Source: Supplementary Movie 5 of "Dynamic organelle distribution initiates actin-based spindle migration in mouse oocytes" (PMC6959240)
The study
The authors ask how formin-2 (FMN2), a protein that nucleates actin filaments, acts on the meiosis-I spindle of mouse oocytes. They film live oocytes expressing different FMN2 constructs and also use mathematical modelling.

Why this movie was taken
It belongs to a rescue test in which oocytes from Fmn2-/- mice are injected with mRNA for full-length FMN2 or for FMN2 lacking a localization domain. The text cites Movies 4 and 5 together for full-length FMN2 and FMN2 lacking the cortical localization domain (amino acids 1-135). By order this is probably the truncated form, but the movie's own caption does not say. One oocyte is shown in a single panel: greyscale transmitted light with magenta, which marks chromosomes elsewhere in the paper; the dye or tag is not stated. The spindle itself is not labelled. The clock runs from 00:00 to 03:00, apparently hours:minutes, over 73 frames, about 2.5 min apart. No scale bar is visible.

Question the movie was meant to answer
In an Fmn2-/- oocyte given this FMN2 construct, does the position of the chromosomes change over time, and if so how?

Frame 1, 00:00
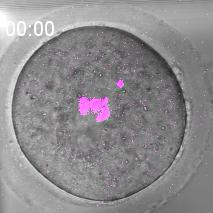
This mouse oocyte, a large round cell inside its zona pellucida, is in meiosis I and must divide very unequally, keeping nearly all its cytoplasm and discarding half of its homologous chromosomes in a small polar body. From other work, microtubules assemble a spindle near the cell centre after the nuclear envelope breaks down, and actin then carries it to the cortex. FMN2 nucleates much of that actin, both around the spindle and in the cytoplasmic mesh, and in Fmn2-/- oocytes the spindle typically stays central. Here an Fmn2-/- oocyte has received FMN2 mRNA, probably the form lacking the cortical localization domain, so the test is whether FMN2 can move the chromosomes without its cortical pool.

At the start, the chromosomes are condensed into an irregular mass close to the cell centre, with one small body, probably an unaligned chromosome or bivalent, lying apart from it. No nuclear outline or polar body is visible, and the cortex is smooth and round. This fits an oocyte past nuclear envelope breakdown, probably in prometaphase, before migration. The spindle is unlabelled, so its axis and organization can only be guessed from the chromosomes.

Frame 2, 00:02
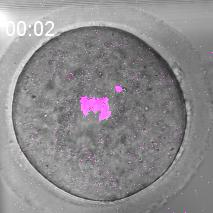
The chromosome mass holds its place near the oocyte centre while the small separate body, probably a bivalent, shifts about half its own width toward it. Taking a typical mouse oocyte diameter of 70 to 80 µm, that is roughly 2 µm in one interval, about 1 µm per minute. A move toward the mass fits congression, in which microtubules and kinetochore or chromosome-arm motors bring a straggler to the spindle equator. With one step and no spindle label, though, cytoplasmic jostling or a change in focal plane could also explain it.

The mass changes outline slightly along one edge, probably as bivalents oscillate or turn within it, but its centre barely moves relative to the smooth, round cortex. So any motion here is rearrangement among chromosomes, not transport of the whole set. A couple of minutes is too short to judge whether this FMN2 construct supports migration.

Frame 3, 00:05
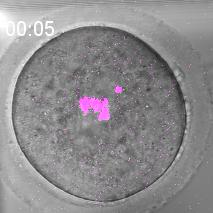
The small separate body, probably an unaligned bivalent, has stopped approaching: it keeps its place to within a fraction of its own width. This weakens the earlier suggestion of steady congression, since the previous step could have been a single jostle, or one phase of the stop-and-go movement that bivalents show in other studies while their kinetochore attachments form and break.

The main chromosome group stays near the oocyte centre but looks looser, with a deeper notch between its lobes and less signal along the edge facing away from the straggler. Bivalents are probably turning or shifting within a still-disordered prometaphase spindle, although some may simply have tilted out of focus. The group's centre moves by well under a micrometre (again assuming a typical oocyte size), and the cortex stays round and smooth. The set as a whole is therefore not yet being carried anywhere, which says little so far about this FMN2 construct.

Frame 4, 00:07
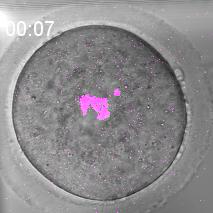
The small separate body, probably an unaligned bivalent, moves toward the main chromosome group again, by about 1 to 2 µm relative to the cortex if the oocyte is of typical size. With the pause before it, this makes two inward steps and a stop, so the congression reading regains some support. Microtubule-based pulling or sliding in short bouts would produce this pattern, though random cytoplasmic jostling is still possible over so few steps.

Within the group, the bivalents have drawn into a more continuous arch. The gaps on the straggler's side have filled, while one arm on the opposite side has lengthened. Signal lost from that side last time has partly returned, which favours bivalents turning or passing through focus over lasting loosening. An arch could reflect chromosomes draped around a forming spindle, but that is a guess.

The group stays near the oocyte centre, so only local rearrangement is visible and there is still no sign of FMN2-driven migration.

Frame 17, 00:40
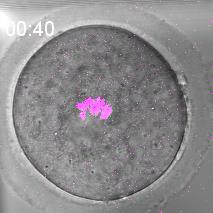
The straggling body, probably a bivalent, reaches the main group and then overshoots it. It touches the group's edge by 00:12, slides along its flank and reappears at 00:20 as a separate body on the opposite, concave side, having covered about 17 µm in 13 minutes if the oocyte is of typical size. It hangs there, a few micrometres from the group, until 00:30, and is back in the group by 00:32, when the group's chromosome area grows by about the area of the lost body. A directed run of over 1 µm per minute past the equator and back fits microtubule-based transport of a bivalent attached first toward one pole and then the other, and makes random jostling unlikely. Attachments are not labelled, so this remains an inference.

The arch has lasted half an hour while individual lobes shift, and it is now slightly broader and shallower. Bivalents therefore seem held in a common arrangement, still short of a tight metaphase plate. The arch opens onto a faint, smoother zone, into which the straggler ran. This could be a forming spindle excluding organelles, but without a spindle label that is a guess.

The group's centre has moved only about 1 µm, no more than its own reshaping could produce. Chromosome gathering has thus proceeded without detectable transport to the cortex. Because spindle migration in wild-type oocytes usually takes hours, this does not yet show that the FMN2 construct fails.

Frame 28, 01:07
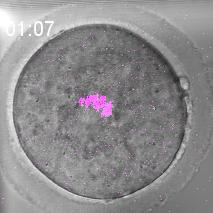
The bivalents are gathering into a narrower common band while the oocyte still leaves them near its centre. Alignment is not smooth: around 00:47 to 00:52 one small body, probably a bivalent, comes away from the group on its outward side, the side from which the first straggler came, and is back against it by 00:55. It could be the same bivalent or another whose attachment is still being corrected. After that, no body lies apart, the lobe that hung from one end of the arch is no longer distinct, and the open arch has become an oblique, plate-like band. Microtubules and kinetochores aligning bivalents toward a spindle equator would produce this, but the set turning or partly leaving focus could look similar.

The smoother zone still lies on the band's concave side, now with darker granular cytoplasm partly bordering it. Its persistence supports an organelle-poor spindle region, though without a label it remains a guess.

The group's centre shifts only about 1 to 2 µm, assuming a typical oocyte size, and the lost lobe could explain much of that. No sustained transport is evident. A small round body at the cortex is more distinct but lacks chromosome signal, so nothing suggests a polar body; a bleb or extracellular fragment is likelier.

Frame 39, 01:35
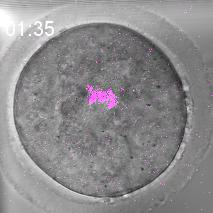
The oocyte may be starting to move its chromosomes as a set, though slowly. Measured against the cortex, the group's centre lies roughly 3 µm from its last position, assuming a typical oocyte size, and now about 6 µm from the cell centre. The shift builds up gradually, at just under 0.1 µm per minute. FMN2-nucleated actin pushing on a spindle could do this, but so could spindle rotation or reshaping of the group. Cytoplasmic drift is less likely, since the granular cytoplasm just ahead of and behind the group does not move outward with it. The nearest cortex is still about 30 µm from the group's centre, so this is at most an early displacement, not a completed migration.

Within the group, the bivalents have changed from an oblique band to a shorter, thicker one, with a lobe projecting from one end only in the last few minutes. This tempers the earlier plate reading: some bivalents are probably still turning or incompletely aligned, or the band is tilting in focus. The paler zone still lies directly against the concave side. Its dark far border has stayed in place, so the zone appears longer behind the advancing group.

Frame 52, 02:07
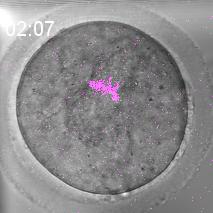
The oocyte is still moving its chromosomes as a set, which strengthens the earlier reading of slow displacement. Measured against the cortex, the group has moved roughly another 3 µm away from the cell centre, assuming a typical oocyte size, in nearly the same direction as before and at just under 0.1 µm per minute. Granular cytoplasm directly ahead of and behind the group moves only about 1 to 2 µm the same way, and some of that beside it hardly moves, so drift of the whole cytoplasm is an unlikely cause. FMN2-nucleated actin pushing on the spindle is a good candidate, but reshaping or rotation of the group could contribute. The nearest cortex is still about 28 µm from the group's centre, so migration is far from complete.

The bivalents have spread from a thick block into a thinner, oblique band with a persistent lobe at one end, probably a plate still not fully aligned. Darker granular cytoplasm borders the paler zone behind the band. It could be organelles crowded around the unlabelled spindle, though transmitted light cannot identify them.

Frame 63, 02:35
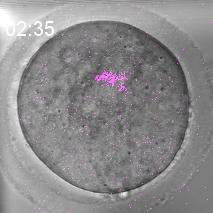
The oocyte now carries its chromosomes outward about twice as fast. Measured against the cortex, the group has moved about another 4 µm, assuming a typical oocyte size, at roughly 0.15 µm per minute, compared with under 0.1 before. For comparison, spindles in another study averaged 0.11 µm per minute in wild-type oocytes and 0.02 in Fmn2-/- oocytes (PMC3128265). A third successive outward shift larger than the group's reshaping makes rotation or rearrangement alone unlikely.

The group travels roughly across its long side, as it would if an unlabelled spindle with its equator at the band were moving pole-first. The paler zone stays against its trailing side, and the darker granular cytoplasm that rims this zone advances by a similar distance about 20 µm behind. That fits a spindle and its surrounding organelles moving as a unit, with FMN2-nucleated actin possibly pushing from behind, but no spindle, actin or organelle is labelled.

If this is the truncated FMN2, the cortical pool is not needed for at least this partial movement. The nearest cortex is still about 24 µm from the group's centre.

The bivalents have not formed a tight plate: the lobe at one end stretches into a slender arm, then shortens, probably as bivalents turn. No two separating sets appear, so anaphase has not visibly begun.

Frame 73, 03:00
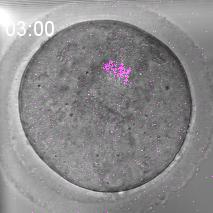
The oocyte carries its chromosomes farther outward, by roughly 4 µm relative to the cortex assuming a typical oocyte size. Most of this happens by 02:52, at close to 0.2 µm per minute, so the faster transport seen by 02:35 continues. Over the last eight minutes, any movement is no larger than the group's own reshaping, so transport may be slowing or pausing. The group again travels across its long side with the paler zone against its trailing side, consistent with pole-first spindle movement. In other work, FMN2 and Spire actin around the spindle gives the initial power, while cortical Arp2/3 produces a hydrodynamic force toward the cortex (PMC11095938). The quicker transport could reflect either, since neither actin pool is labelled, but no last rush to the cortex appears.

The bivalents shorten their projecting arm and form a thicker, oblique band without separating, so neither anaphase nor a polar body is visible.

Over three hours, the chromosomes have gone from near the centre to about 17 µm off-centre, still about 20 µm from the nearest cortex. If this is the truncated FMN2, its non-cortical pool probably supports substantial migration, but one oocyte without an uninjected comparison cannot prove rescue.

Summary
In a mouse oocyte, microtubules gather the bivalents on a meiosis-I spindle, and FMN2-nucleated actin normally helps carry that spindle off-centre so that the division is unequal. Here an Fmn2-/- oocyte was given an FMN2 construct, probably the one lacking the cortical localization domain.

For the first hour, the oocyte mainly reorganizes its chromosomes near its centre. A separate body, probably an unaligned bivalent, steps inward, reaches the group by 00:12, passes along its flank and hangs on the opposite side from 00:20 to 00:30 before rejoining at 00:32. A body again comes away on the first side around 00:50 and rejoins by 00:55. The group changes from an arch to an oblique band by 01:07.

The oocyte then moves the whole set outward. Measured against the cortex and assuming a 75 µm cell, the group shifts about 1 µm by 01:07, another 5 to 6 µm by 02:07 and another 8 µm by 03:00, perhaps slowing after 02:52. A paler zone on its trailing side, rimmed by darker granular cytoplasm, advances with it during the faster phase. The group ends about 17 µm off-centre and 20 µm from the nearest cortex. Actin pushing on the spindle is the likely cause, but neither is labelled. Neither anaphase nor a polar body is seen.

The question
The chromosomes do change position: the oocyte keeps them near its centre for about an hour, then carries them outward with rising speed, roughly 14 to 15 µm in total, without reaching the cortex. The frames at 01:07, 02:07 and 03:00 show this. The kymograph agrees on the onset, although it includes about 4 µm of whole-oocyte shift and loses the group late, when it leaves the sampled line.

The movie clearly answers whether and how position changes, but only partly what this means for FMN2. Its later speeds exceed the 0.02 µm per minute reported for spindles in Fmn2-/- oocytes and reach or pass the 0.11 reported for wild type (PMC3128265). In the paper's Movies 3 and 4 the chromosomes move about 13 to 16 µm in the same three hours, and in Movie 6 they stay within about 1 µm of their starting distance from the centre, but which construct each shows is not stated in the material here. If the construct in this movie is the truncated form, cortical localization is probably not needed for substantial migration. The constructs' identities, a labelled uninjected control, more oocytes and later times are missing.

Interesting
1. The early straggler runs from one side of the group to the other along a line within about 5 to 10 degrees of the path the chromosomes later take. If it was a bivalent moving between the poles, the spindle axis that guides migration was already set some 45 minutes before migration began. Confidence is low, from one cell. Imaging tubulin and kinetochores in 3D would test it.

2. The oocyte speeds up transport, from no detectable outward drift in the first hour to about 0.08 and then 0.17 µm per minute in the second and third. A small offset could reinforce itself through uneven organelles and actin, Arp2/3-driven flow could be joining in, or FMN2 protein could still be accumulating from the mRNA. The speeding-up is fairly certain, its cause is not. Co-imaging tagged FMN2, mitochondria and actin, and varying the mRNA dose or injection time, would separate these.

3. The oocyte shifts about 3 µm within its zona, in roughly the chromosomes' direction and mostly after 01:07, when the zona itself is still; another 1 µm or so of earlier movement is shared with the zona. The timing fits a reaction to forces on the cytoplasm or cortex, but passive drift is also possible. Tracking zona landmarks and surface beads, with and without actin inhibition, would test this.

